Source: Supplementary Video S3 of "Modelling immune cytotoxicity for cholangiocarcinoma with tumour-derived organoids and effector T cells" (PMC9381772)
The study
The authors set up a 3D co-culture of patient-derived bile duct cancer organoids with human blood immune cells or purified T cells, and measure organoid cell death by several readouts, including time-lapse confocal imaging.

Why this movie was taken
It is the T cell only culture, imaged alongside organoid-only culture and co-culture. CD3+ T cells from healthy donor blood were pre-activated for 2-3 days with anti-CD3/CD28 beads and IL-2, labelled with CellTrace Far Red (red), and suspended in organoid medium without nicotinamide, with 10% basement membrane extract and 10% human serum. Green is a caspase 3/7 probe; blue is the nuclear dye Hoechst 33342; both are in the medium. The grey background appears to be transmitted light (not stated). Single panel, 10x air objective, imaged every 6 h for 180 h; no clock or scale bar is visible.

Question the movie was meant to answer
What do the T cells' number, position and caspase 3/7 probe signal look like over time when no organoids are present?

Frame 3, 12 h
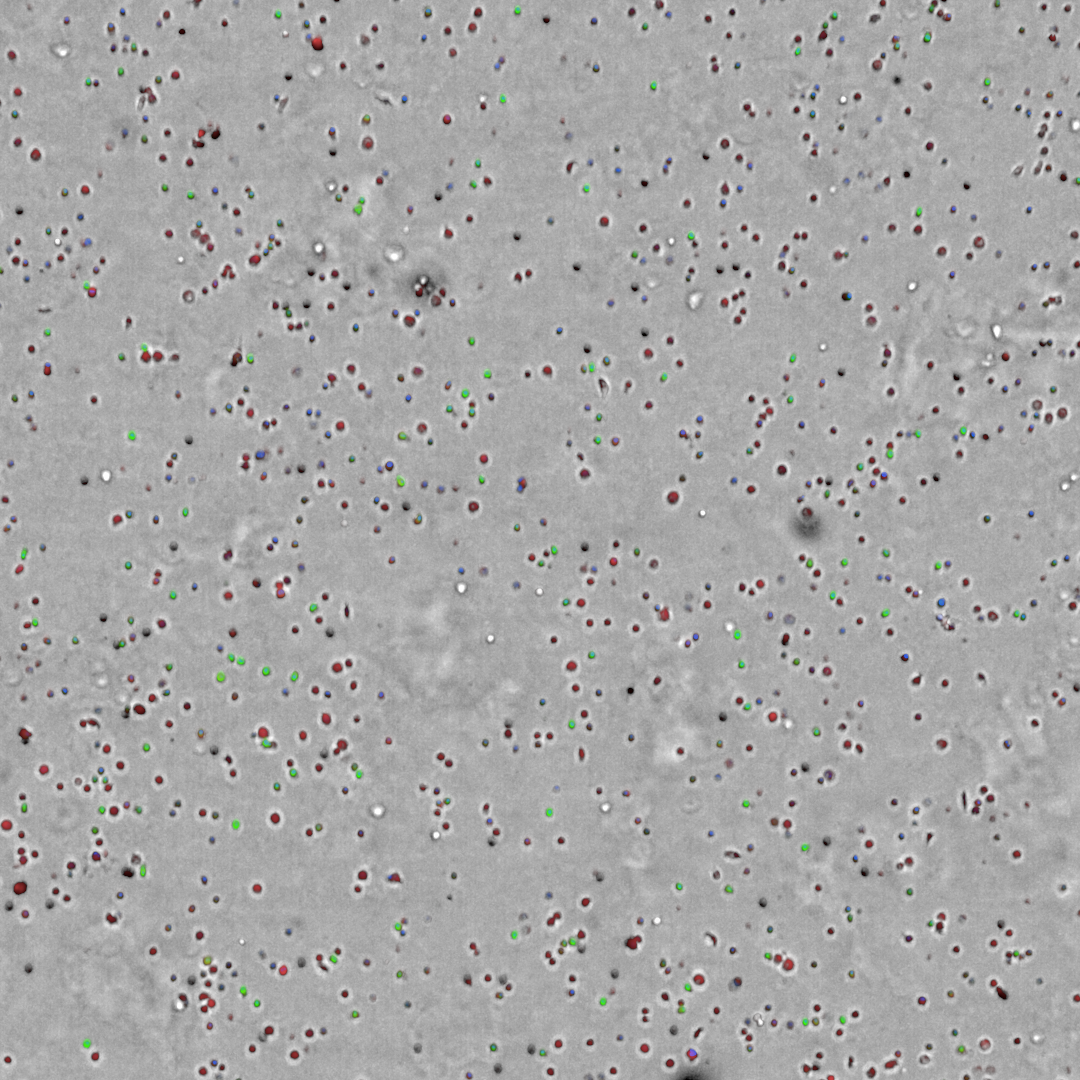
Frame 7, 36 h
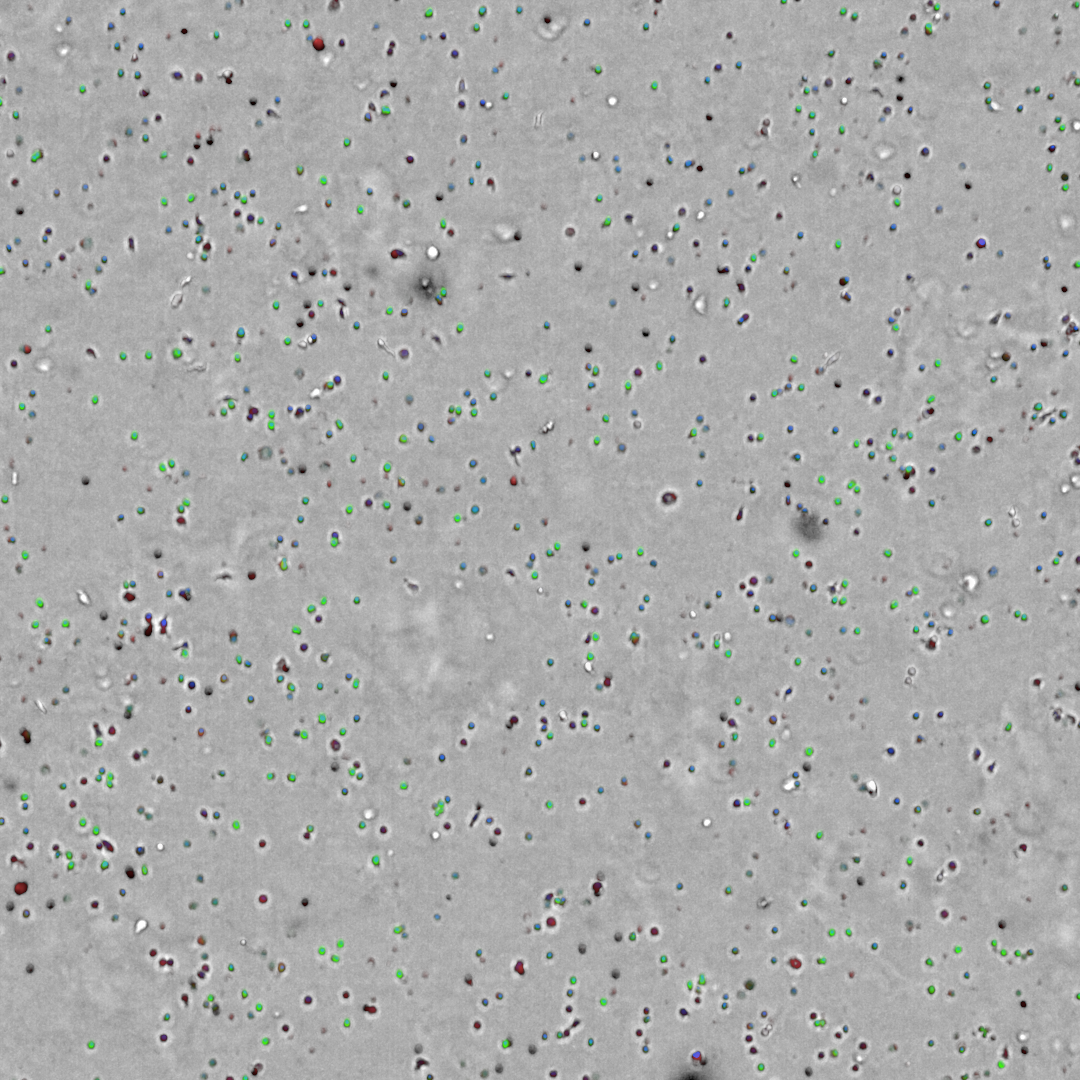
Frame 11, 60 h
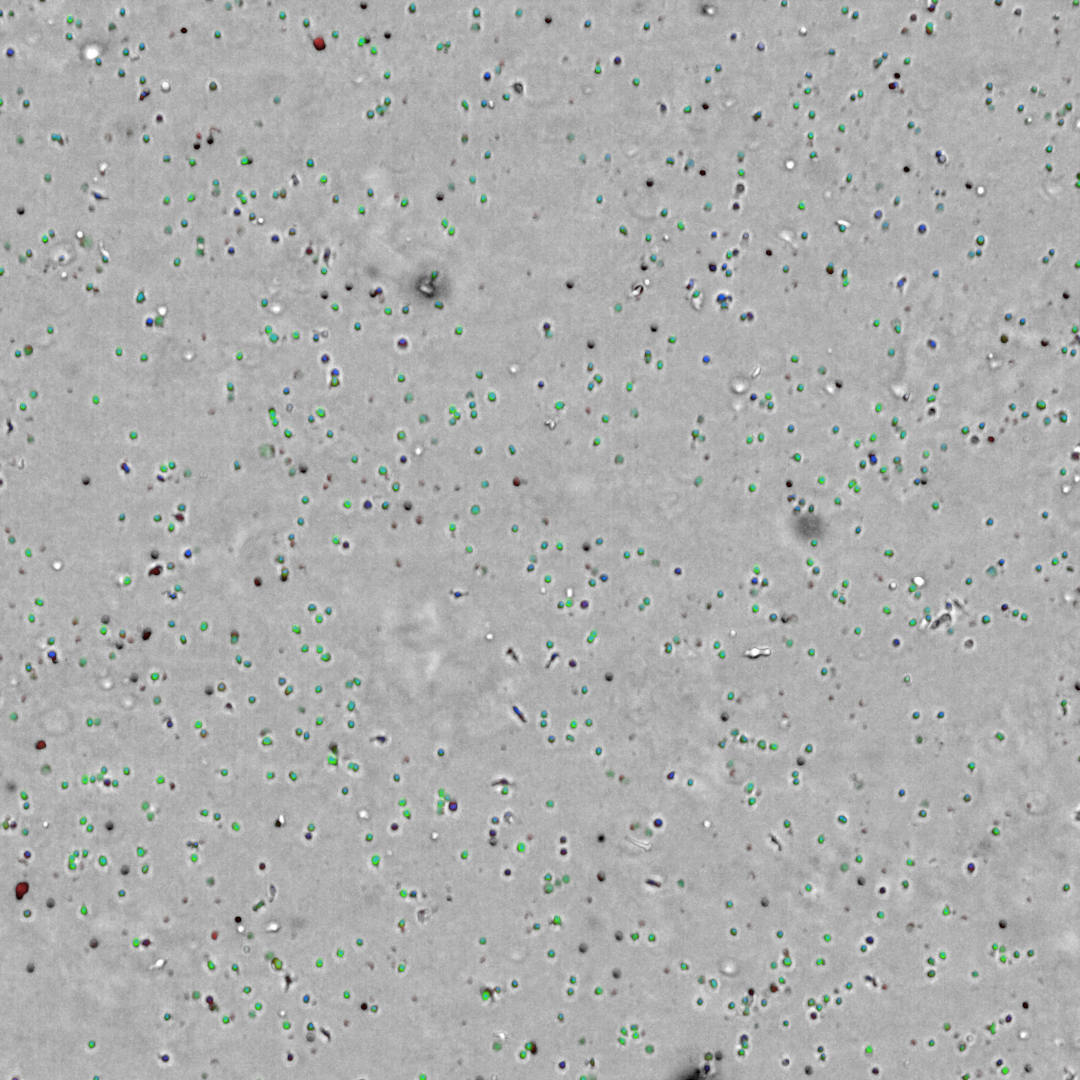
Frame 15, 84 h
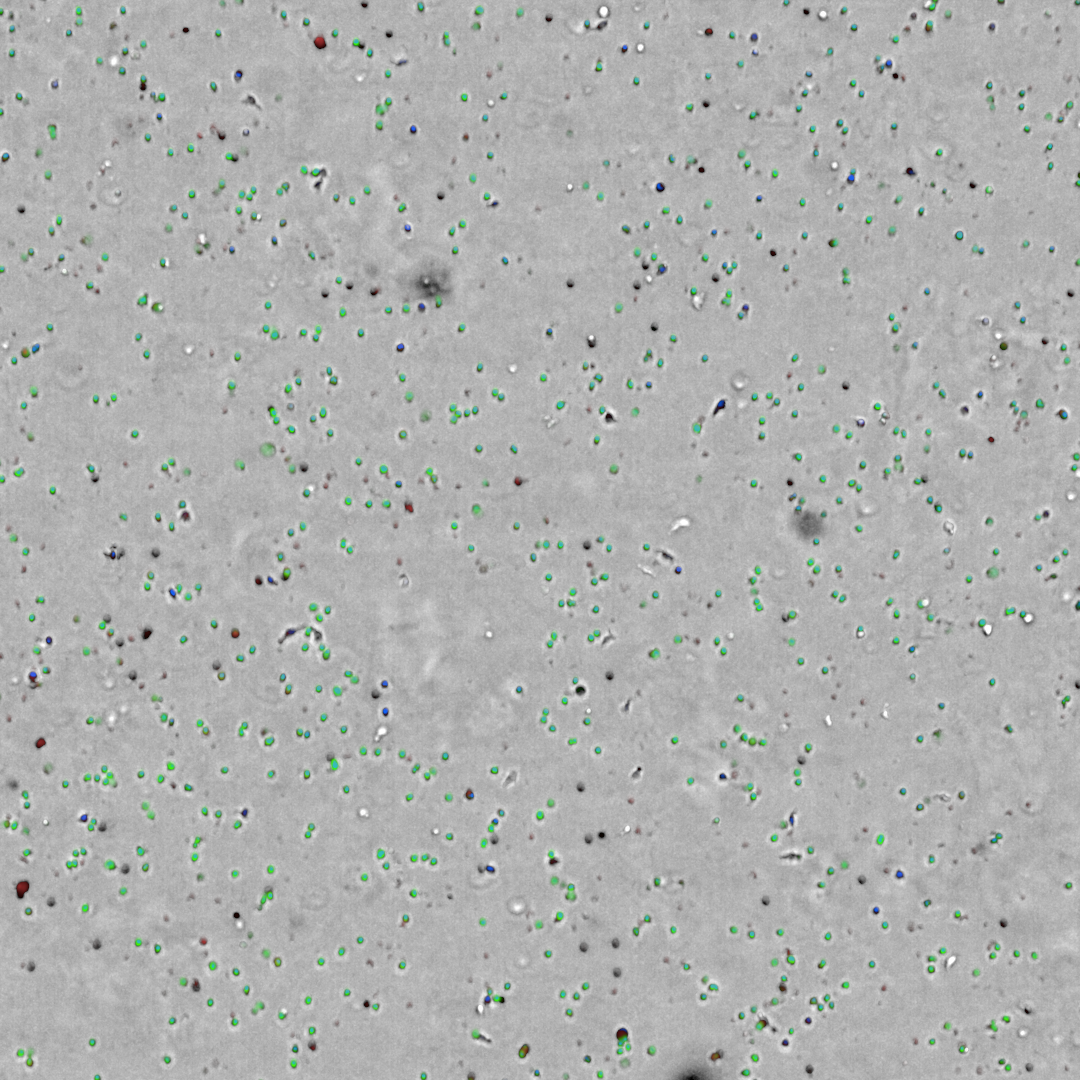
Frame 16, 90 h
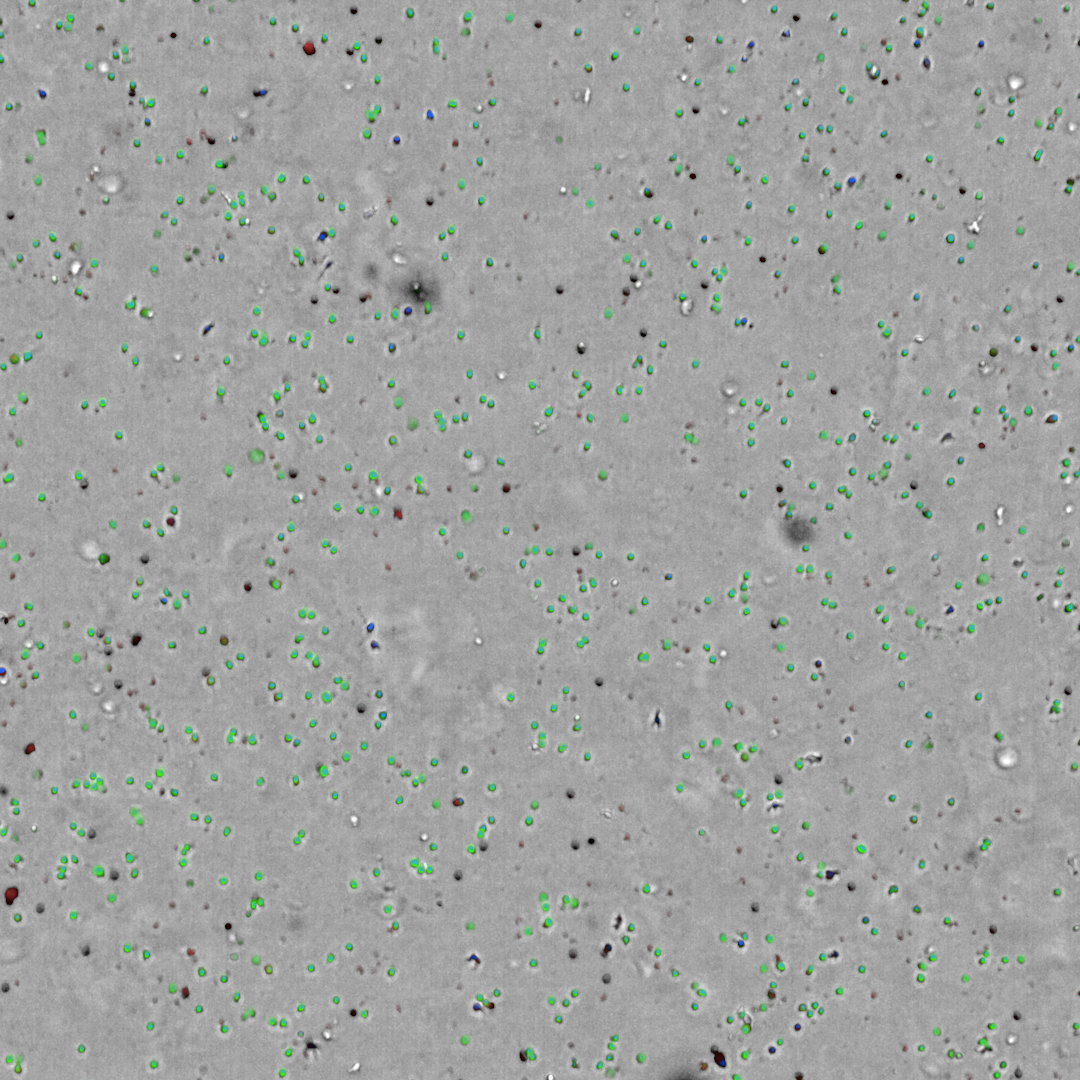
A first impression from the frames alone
The order of death markers reverses: later deaths become Hoechst-bright well before caspase 3/7 signal appears. Seen: from 6 to 12 h, most stationary cells that became caspase-positive had been CellTrace-positive without strong Hoechst. From about 18 h, many unmoved bodies are Hoechst-dominated first and gain caspase signal one or more frames later. Late single cases take roughly 12-24 h. Known: the probe needs cleavage by executioner caspases and then DNA binding, while Hoechst brightens with chromatin condensation or easier entry. Inference: later deaths may begin with membrane or chromatin change and reach caspase activity late, or proteases in corpses may cleave the probe after death. If so, the caspase curve lags true death and mixes two death modes. Slow dye entry or photoconversion of Hoechst are serious alternatives.

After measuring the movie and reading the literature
Two dye orders coexist early; no reversal
In the first two days some T cells turn green with the caspase probe at once while a similar number first turn Hoechst-blue, of which 51 of 91 were seen to become green-dominant a median of about 36 hours later, but both orders run side by side and there is no switch from one to the other with time.

The tests that would decide the mechanism (caspase inhibitor, impermeant DNA dye, Hoechst-only wells, finer sampling) cannot be run on these files, so the cause remains untested. The claimed reversal came out negative.

The first reader saw a real pattern but put it in the wrong order in time. After registration I followed resting bodies and their colours. In one pattern a CellTrace-red body becomes strongly green within one or two 6 h frames and Hoechst creeps up later. In the other, Hoechst jumps in one frame with only a small green rise, and green then climbs for days. Both are visible in raw crops. The onset colours fit two overlapping groups better than one.

At 6-54 h, 91 of 224 witnessed onsets were blue-first, 91 green-first and 42 already mixed. Of the 91 blue-first, 51 became green-dominant within their track; the others were lost first. Blue-first is present from 6-12 h (24 against 37), exceeds green-first at 18-24 h, and falls to 6 against 36 after 60 h. Late Hoechst-first cases exist but are a minority. The co-culture movie shows the same mixture once four frames that evidently belong at its start are moved there. The organoid-only movie cannot test it.

At the blue step 37 of 54 bodies with measurable CellTrace drop in red, against 79 of 301 waiting intervals. Something happens to the cell then. Membrane failure is one reading, but green-first bodies drop too (36 of 41), and Fig. 3e shows residual red in some bodies at 90 and 180 h.

The slow green has no settled source. Later-onset bodies ramp faster, yet early corpses do not speed up as the culture ages, so a build-up of cleaved dye in the medium is not supported as the driver. Photoconversion of Hoechst by the 405 nm laser stays open: bluer bodies gain more green. One Hoechst-bright organoid under the same light never turned green-dominant, but it is a single, probably living object. Non-caspase cleavage of DEVD probes is documented, and mixed apoptotic and necroptotic death is known in human T cells. Two event orders in one population are known from cancer cells.

The source paper says only that many T cells are probe positive, from apoptosis or activation. The useful lesson is modest: in these two movies green area lags the first visible change in part of the T cells and is not a clean apoptosis rate.

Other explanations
(1) Hoechst photoconversion or spill as main source of late green, about 25%. For: 405 nm excitation, 7 planes, 31 time points; within blue-first bodies green gain rises with blue (rho 0.44, p=0.0008, n=54), and weakly in green-first (rho 0.30, n=85), though those show no net gain (-1.1 per frame); a steady dose-like ramp in early corpses also fits. Against: one Hoechst-bright organoid in S1 never turns green-dominant in 180 h (green/blue excess 0.24-0.47) whereas blue-first bodies go from 0.16 to about 2.5 in 54 h; later-onset bodies ramp faster. The organoid is one object, probably living, and can renew dye. Not excluded.
(2) Hoechst loading history, about 10% as the whole cause. For: pre-staining is described for organoids, not T cells, and medium Hoechst was 0.1 ug/ml; waiting cells gain blue with time. It likely explains why early green-first cells look Hoechst-poor. Against: does not explain one-frame blue steps at 12-24 h.
(3) Apoptosis with early condensation and slow caspase activity, about 10%. Against: a ramp lasting 60 h or more.
(4) Live Hoechst-stained cells at rest counted as blue-first, mainly late, about 5% as the whole cause. For: moving blue cells at 60-72 h.
(5) Tracking or threshold error, under 5% as the whole cause: three thresholds, a red-free rule and crops agree, but many tracks are short and identity across 6 h is not certain.

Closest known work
Nearest opened: PMC5253725 (passages read). It separates necrosis (soluble probe lost before cleavage) from apoptosis (cleavage first) in live single cells. Same: two event orders in one population. Differs: engineered cancer cells, FRET probe, drugs. Left as new here: only the counts and slow green ramp in bead-activated human T cells over a week.
PMC5261025 (passages read): Annexin V labels faster and more cells than CellEvent DEVD; DEVD probes can be cut by non-caspase proteases. Same caveat about probe lag; MEFs, 24-48 h.
PMC5342484 (passages read): TCR-transduced human T cells show apoptotic and necroptotic morphology on restimulation. Same mixed death; no time-lapse dye order.
PMC6392149 (passages read): 405 nm laser makes Hoechst emit green; high power, about a minute, against 31 exposures here.
PMC3599614 (passages read): Hoechst in 6 h neuron death imaging; no caspase order.
PMC2360094 (passages read): assays that do not separate apoptosis from necrosis; not this probe.
PMC4246133 (not opened, abstract): UV photoconversion of Hoechst 33258.

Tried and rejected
Reversal of order with time: rejected. Build-up of cleaved dye in the medium as driver of the ramp: I first favoured it; the same-calendar test does not support it. First red-loss test (60% and 82% against 14%): replaced, because its onset rule used red; the corrected control is 26%. Field-wide green gain or display scaling: rejected, never-coloured bodies stay neutral while grey level shifts at frames 16 and 28. Stage shift at 90 h corrected by registration; repeated frame 32 dropped. Tracing back from late green bodies was not used for counts, as most traces were short. Photoconversion: not excluded.

